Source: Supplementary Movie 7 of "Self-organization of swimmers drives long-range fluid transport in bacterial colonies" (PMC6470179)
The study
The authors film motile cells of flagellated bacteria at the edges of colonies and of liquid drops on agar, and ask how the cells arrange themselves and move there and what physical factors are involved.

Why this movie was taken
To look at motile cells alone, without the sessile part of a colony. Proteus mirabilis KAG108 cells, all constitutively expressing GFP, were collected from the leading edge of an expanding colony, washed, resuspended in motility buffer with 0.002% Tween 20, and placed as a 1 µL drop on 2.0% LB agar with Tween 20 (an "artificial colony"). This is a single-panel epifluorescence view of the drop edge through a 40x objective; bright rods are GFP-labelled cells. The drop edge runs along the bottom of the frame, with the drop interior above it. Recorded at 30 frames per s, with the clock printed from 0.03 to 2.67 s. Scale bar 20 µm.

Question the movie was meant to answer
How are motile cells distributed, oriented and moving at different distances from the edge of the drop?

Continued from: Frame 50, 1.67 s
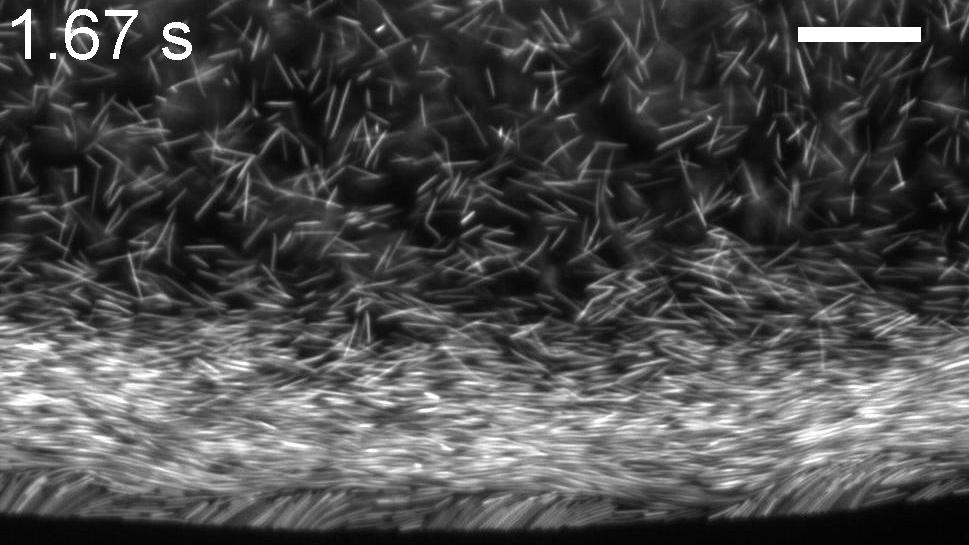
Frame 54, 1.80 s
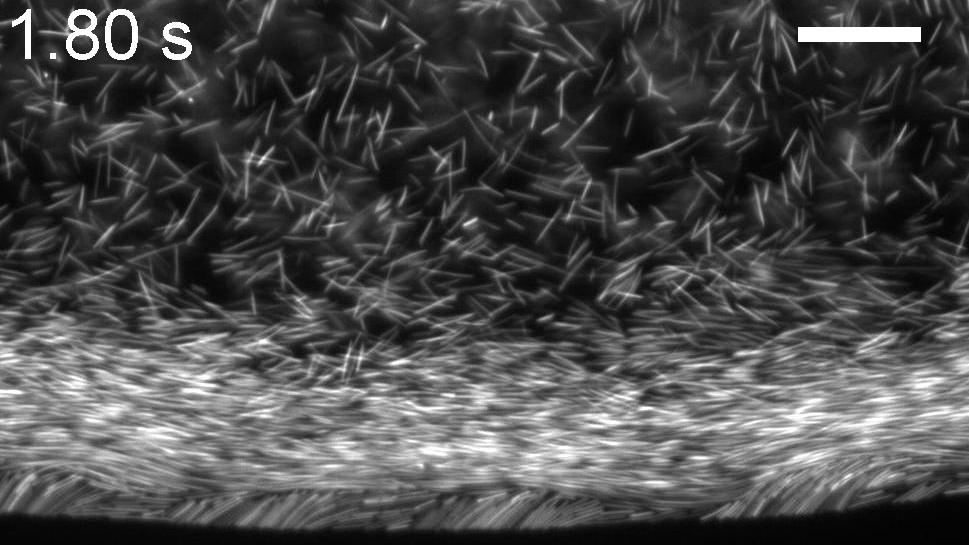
Entering swimmers can line up with one another before they line up with the edge. Two or three steep rods at the belt's inner margin start as a loose fan, one at roughly 65° and another nearly perpendicular. By 1.80 s they lie almost parallel at about 80°, having moved 3–5 µm toward the rim, roughly 30 µm/s. Contact probably favours whichever orientation the nearest cells share, so a small steep group may resist the aligned belt for a while. A thinly populated gap beside them probably helps, since few edge-parallel cells are there to turn them. Two lone steep rods farther in advance about 3 µm and tilt only about 5–10°.

The raft that swung out of alignment is breaking up: fewer oblique cells remain, some now near 50°, while edge-parallel cells occupy part of the gap behind it. The disruption is therefore probably short-lived. Rim bundles continue clockwise about 2 µm, slant unchanged.

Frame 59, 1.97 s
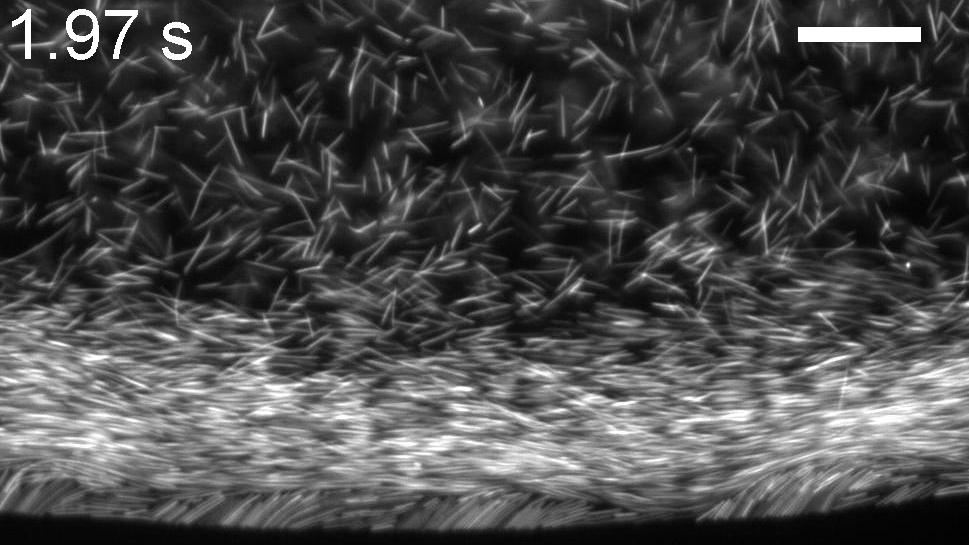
The small steep group does not hold out for long: two rods that had become parallel turn together soon after, so my suggestion that such a group resists the aligned belt holds only briefly. The pair stays side by side while tilting from about 80° to 50° between 1.83 and 1.93 s and advancing about 4 µm toward the rim; by 1.97 s it can no longer be told apart from belt cells. Close neighbours probably couple their turning through contact and flow.

Turning does not always need crowding. A lone rod just inside the margin swings about 40°, passing through perpendicular, partly in a thinly populated gap. A steep rod about 7 µm away keeps its opposite lean, which argues against one uniform shear; curved swimming near a surface is possible.

Elsewhere a nearly perpendicular rod swims about 4 µm into the belt without turning, probably in another layer. Rim bundles continue clockwise about 2 µm, slant unchanged.

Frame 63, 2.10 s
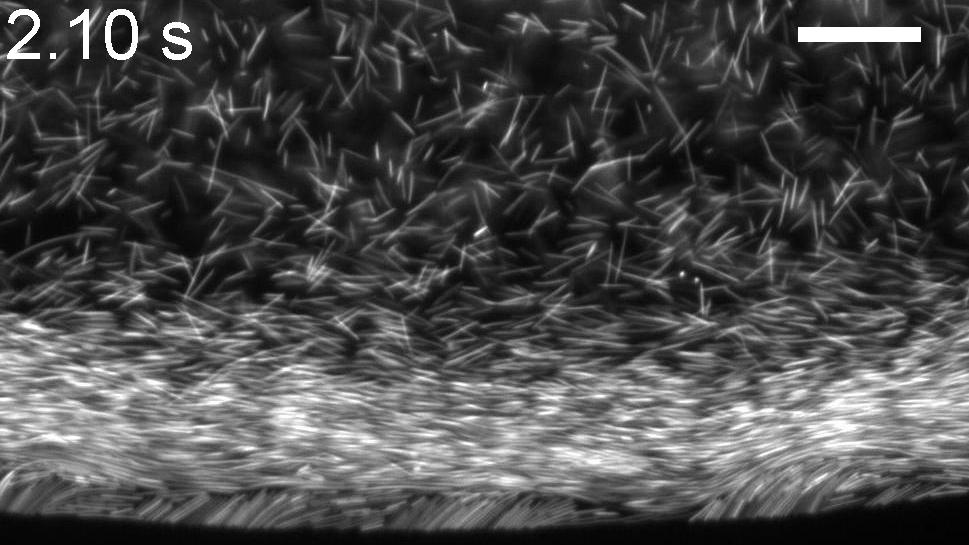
The cells' speed near the belt's inner margin probably comes mainly from their own flagella rather than from bulk flow. One bright, short cell there hardly moves, drifting about 1 µm in 0.13 s at a constant angle, like a weakly motile or inactive passenger. Less than 20 µm away, a steep rod advances about 4 µm toward the rim, roughly 30 µm/s. The bright cell is an imperfect tracer, since it may lie at another depth.

That steep rod turns gradually by about 25°, passing through perpendicular, even though its surroundings are fairly sparse. This supports the earlier case that turning does not need dense packing. Nearby, several steep rods move 3–4 µm toward the rim and draw together into a tight fan, where contact may couple their headings.

At another place on the margin, two short rods shrink to bright points, probably because they tip toward the viewing axis. If so, the liquid there is deep enough for cells to stand nearly upright and pass over one another. Rim bundles continue clockwise about 2 µm, slant unchanged.

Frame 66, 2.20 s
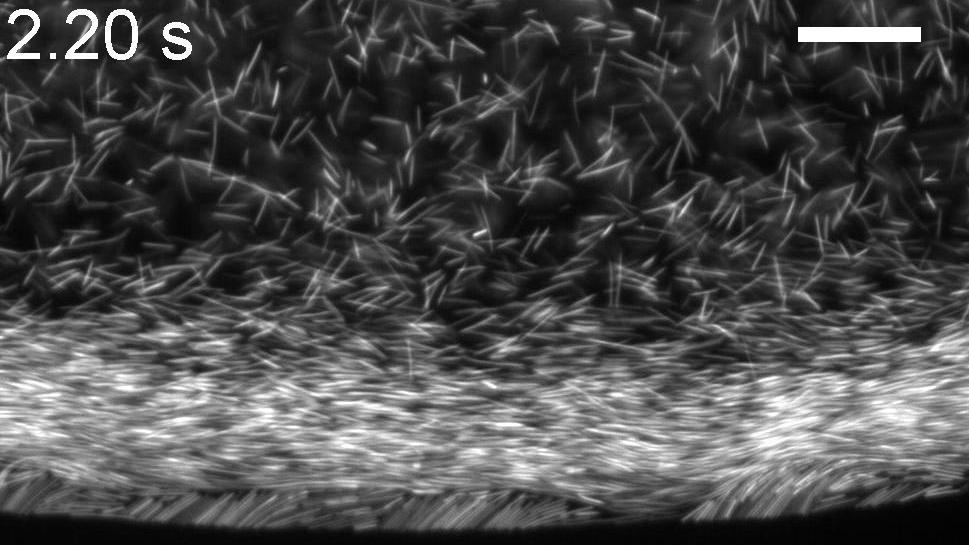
Cells at different depths share the belt's inner margin, and this interval strengthens that reading. A faint, long rod, probably out of focus, advances roughly 3 µm toward the rim between 2.13 and 2.20 s. It crosses the edge-parallel cells on a steep course and tilts only about 10°, as expected if it swims above or below them. Elsewhere, another steep rod advances about 4 µm in 0.1 s, close to 40 µm/s, and reaches the brighter part of the belt still nearly perpendicular.

Contact can also hold a swimmer back. A short steep rod whose tip meets oblique neighbours barely advances after 2.13 s, then appears shorter, perhaps because it tips out of the focal plane. Beside it, the two bright points stay almost in place to 2.13 s, then one is lost and the other smears briefly before disappearing. Upright cells changing depth or lying down would explain this.

Rim bundles continue clockwise about 1.5 µm, slant unchanged, while the bright cell noted earlier barely moves, so local flow there stays weak.

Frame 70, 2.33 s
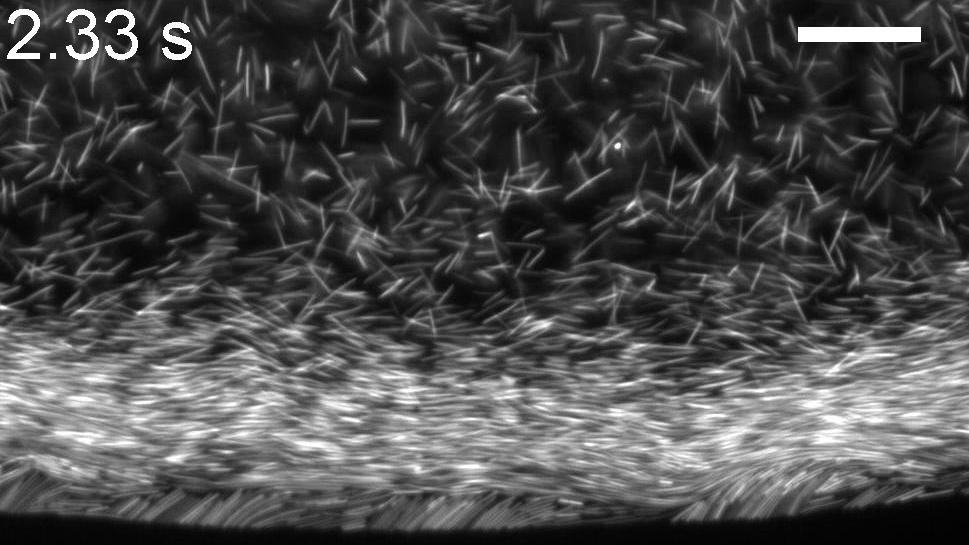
The belt's alignment buckles, and this time the bend reaches farther in than the marginal raft noted earlier. Over a stretch of about 15 µm, cells that lay edge-parallel at 2.20 s begin to tilt near 2.27 s. By 2.33 s they form a shallow arch, its two flanks tilted oppositely by roughly 20–35°. Darker, thinner patches open below it and nearer the rim, so cells are probably being displaced as well as turned. Swimmers that push fluid along their axes could destabilise aligned rows in this way, but collisions between the belt's two opposed streams, entering cells or a local current could equally have triggered the bend. Elsewhere the belt stays aligned.

The steep rod that had reached the brighter belt advances another 4–5 µm by 2.30 s, still steep, then is lost among other cells. In the interior, a bright point holds its place from 2.27 s, probably an upright cell seen end-on. Rim bundles continue clockwise about 2 µm, apparently undisturbed by the buckling.

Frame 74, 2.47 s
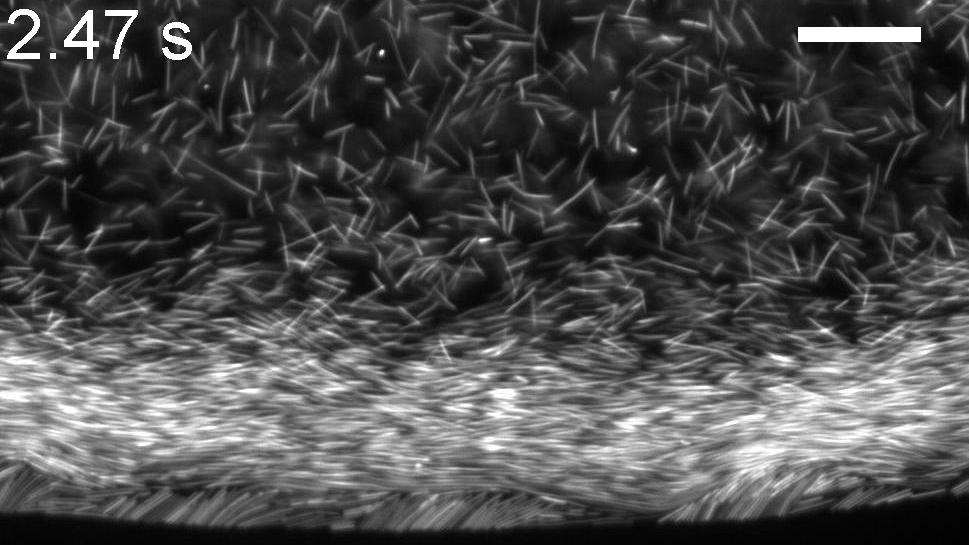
The buckled stretch of the belt loses its arch quickly, but the cells do not simply return to edge-parallel order. Most of the bend flattens and the dark patch beneath it shrinks by 2.40–2.43 s, as cells turn or move into the space. Around 2.43–2.47 s, rods slanted in opposite directions, roughly 30–45° to the edge, form a cross-hatched patch beside the former crest. Rods packed in one layer could hardly cross like this, so they probably overlap at different depths. Near the belt's margin, alignment is probably reset repeatedly by incoming cells and local instability, while deeper cells remain mostly edge-parallel.

In the interior, the upright cell seen as a bright point starts to lengthen by 2.43 s and is a short streak by 2.47 s, as if tipping toward the focal plane; this supports the end-on reading. A steep rod nearby the disturbed margin advances about 3–4 µm toward the rim without aligning. Rim bundles slide clockwise about 2 µm, slant unchanged.

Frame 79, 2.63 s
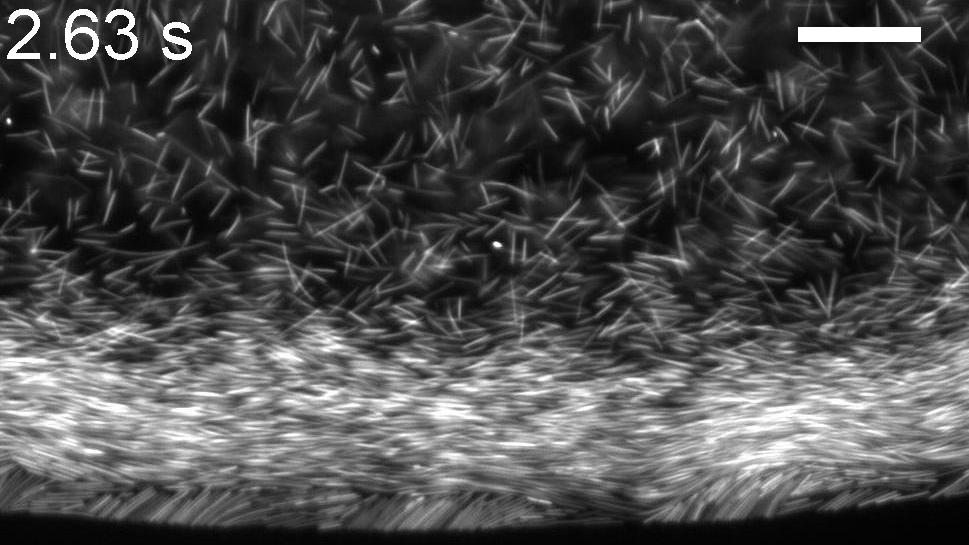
The motile cells keep the same layered arrangement to almost the end of the clip, although individual cells keep moving. At the belt's inner margin, two steep rods swim side by side toward the rim, about 2 µm in 0.07 s (roughly 30 µm/s), without turning. Only a few micrometres away, the weakly motile bright cell creeps about 2 µm counterclockwise in 0.17 s, near 12 µm/s. This supports flagellar propulsion rather than shared flow, though the drift, faster than before, suggests a weak current along the edge there.

Entry is still unevenly coupled to alignment. One steep rod tilts from about 60° to 50° as it meets belt cells and is then lost among them; a loose fan of steep rods elsewhere advances about 3 µm without aligning. Parts of the margin remain oblique, while the deeper belt stays mostly edge-parallel around its fixed spot. Rim bundles slide clockwise about 2.5 µm, slant unchanged, so rim motion persists independently of disorder at the margin.

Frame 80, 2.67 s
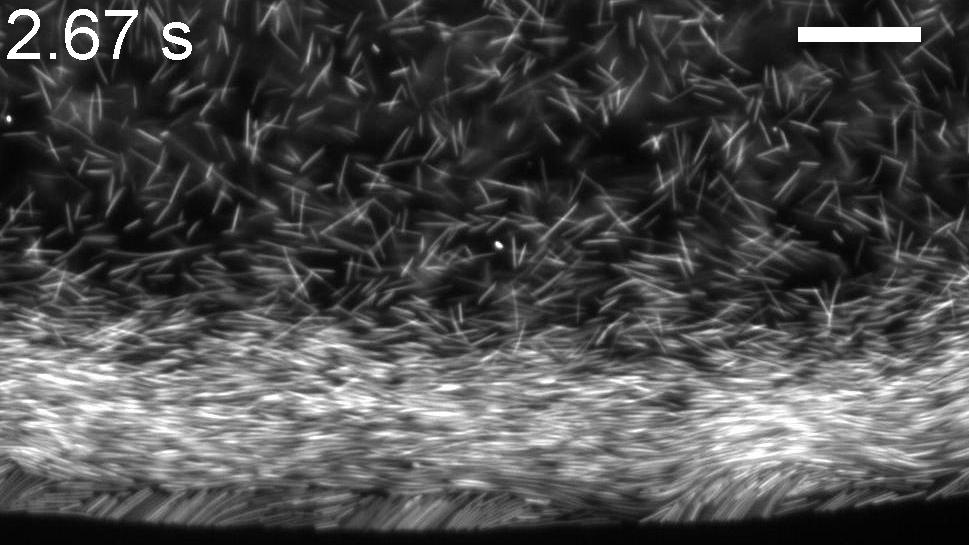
The last 0.03 s adds no new event, but it shows how quickly belt cells exchange places while their shared orientation lasts. Bright clusters and small gaps rearrange between these two frames, yet most rods deep in the belt remain edge-parallel around a nearly fixed spot. At the 70–80 µm/s of the belt's rim-side traffic, a cell covers about 2.5 µm between frames, and cells heading the opposite way separate by about 5 µm. Two overlapping streams can therefore reshuffle the pattern completely while every cell keeps to the edge direction.

At the inner margin, the steep pair advances about 1 µm toward the rim without turning, while the weakly motile bright cell hardly moves. Rim bundles shift about 0.5 µm clockwise, slant unchanged.

These washed cells thus keep three zones without a sessile colony: slanted cells sliding one way along the rim, a crowded, aligned belt with two-way traffic and exchange at its inner margin, and sparser swimmers with mixed headings. Confinement, crowding and self-propulsion probably sustain this; no growth is needed.

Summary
Washed *Proteus* swimmers in a thinning fluid wedge hold three zones from 0.03 to 2.67 s, too briefly for growth to matter. At the rim, a single strip of close-packed, slanted cells slides clockwise as displayed throughout, about 41 µm in all, slowing from about 18 to 14 µm/s. Next inward, a crowded belt about 25 µm wide keeps edge-parallel alignment while its cells run along the edge both ways at once. The two streams are fastest beside the rim strip, roughly 70–90 µm/s, and slow to about 35–55 µm/s at the inner side. Farther in, sparser swimmers have mixed headings and the trackable ones move at about 20–30 µm/s.

The belt's inner margin exchanges cells in both directions. Steep entrants advance at roughly 20–50 µm/s; some turn toward the edge (0.73–0.87, 1.20–1.47, 1.83–1.93 s), one way or the other, while others cross far without turning, probably at another depth. Alignment also fails locally: a raft swings oblique at 1.53–1.63 s and a stretch buckles at 2.27–2.33 s, then partly flattens. Confinement, crowding and self-propulsion probably sustain this balance, with local flow contributing.

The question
The movie answers the question well for distribution, orientation and motion. Slanted cells lie within about 6 µm of the edge and all slide clockwise, visible at 0.03, 0.73, 1.33, 2.10 and 2.67 s. Dense edge-parallel cells fill the next 25 µm, then alignment and density fall gradually toward the interior; alignment is nearly gone by about 55 µm. Belt cells stream both ways in every interval. A bright cluster running counterclockwise at about 100 µm/s (0.93–1.10 s) is a visible pack of such cells. Counterclockwise cells are somewhat faster than clockwise ones across most of the belt, and their signal is stronger near its rim side, though unevenly along the edge. Interior texture drifts counterclockwise at about 5 µm/s. These suggest a modest net counterclockwise motion inside the clockwise rim, but overlapping cells prevent counting the two streams. Depth, fluid flow and the physical cause are not measured.

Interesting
Rim cells keep one slant and one direction. The paper's phase-contrast drop shows the same clockwise rim at about 15 µm/s, so this is unlikely to be chance. A chiral bias from flagellar and body rotation near surfaces could cause it. I am sure of the motion, unsure of the cause. Cells with altered flagellar handedness, non-motile cells and passive beads would separate swimming bias from flow.

Belt cells share an axis but not a direction. In the paper's dilute-colony movie, single cells also pass each other along the edge in opposite directions at about 100 µm/s, so two-way running needs no crowd. *E. coli* circles clockwise at solid surfaces and counterclockwise at air–liquid ones [PMC5822344]; cells nearer the agar and nearer the air might therefore be held to the edge in opposite directions. This is a guess. Fast three-dimensional imaging of sparsely labelled cells, with flagella stained, would show whether heading follows depth, and whether entrants that cross without turning do so in another layer.

The belt's margin repeatedly loses alignment (1.53–1.63, 2.27–2.47 s). Hydrodynamic instability of swimmers that push fluid along their axes could explain this, as could collisions between opposed streams or incoming cells. I am moderately sure the events are real, less sure of the mechanism. Varying cell density and swimming speed, then measuring buckling frequency and wavelength, would test it.

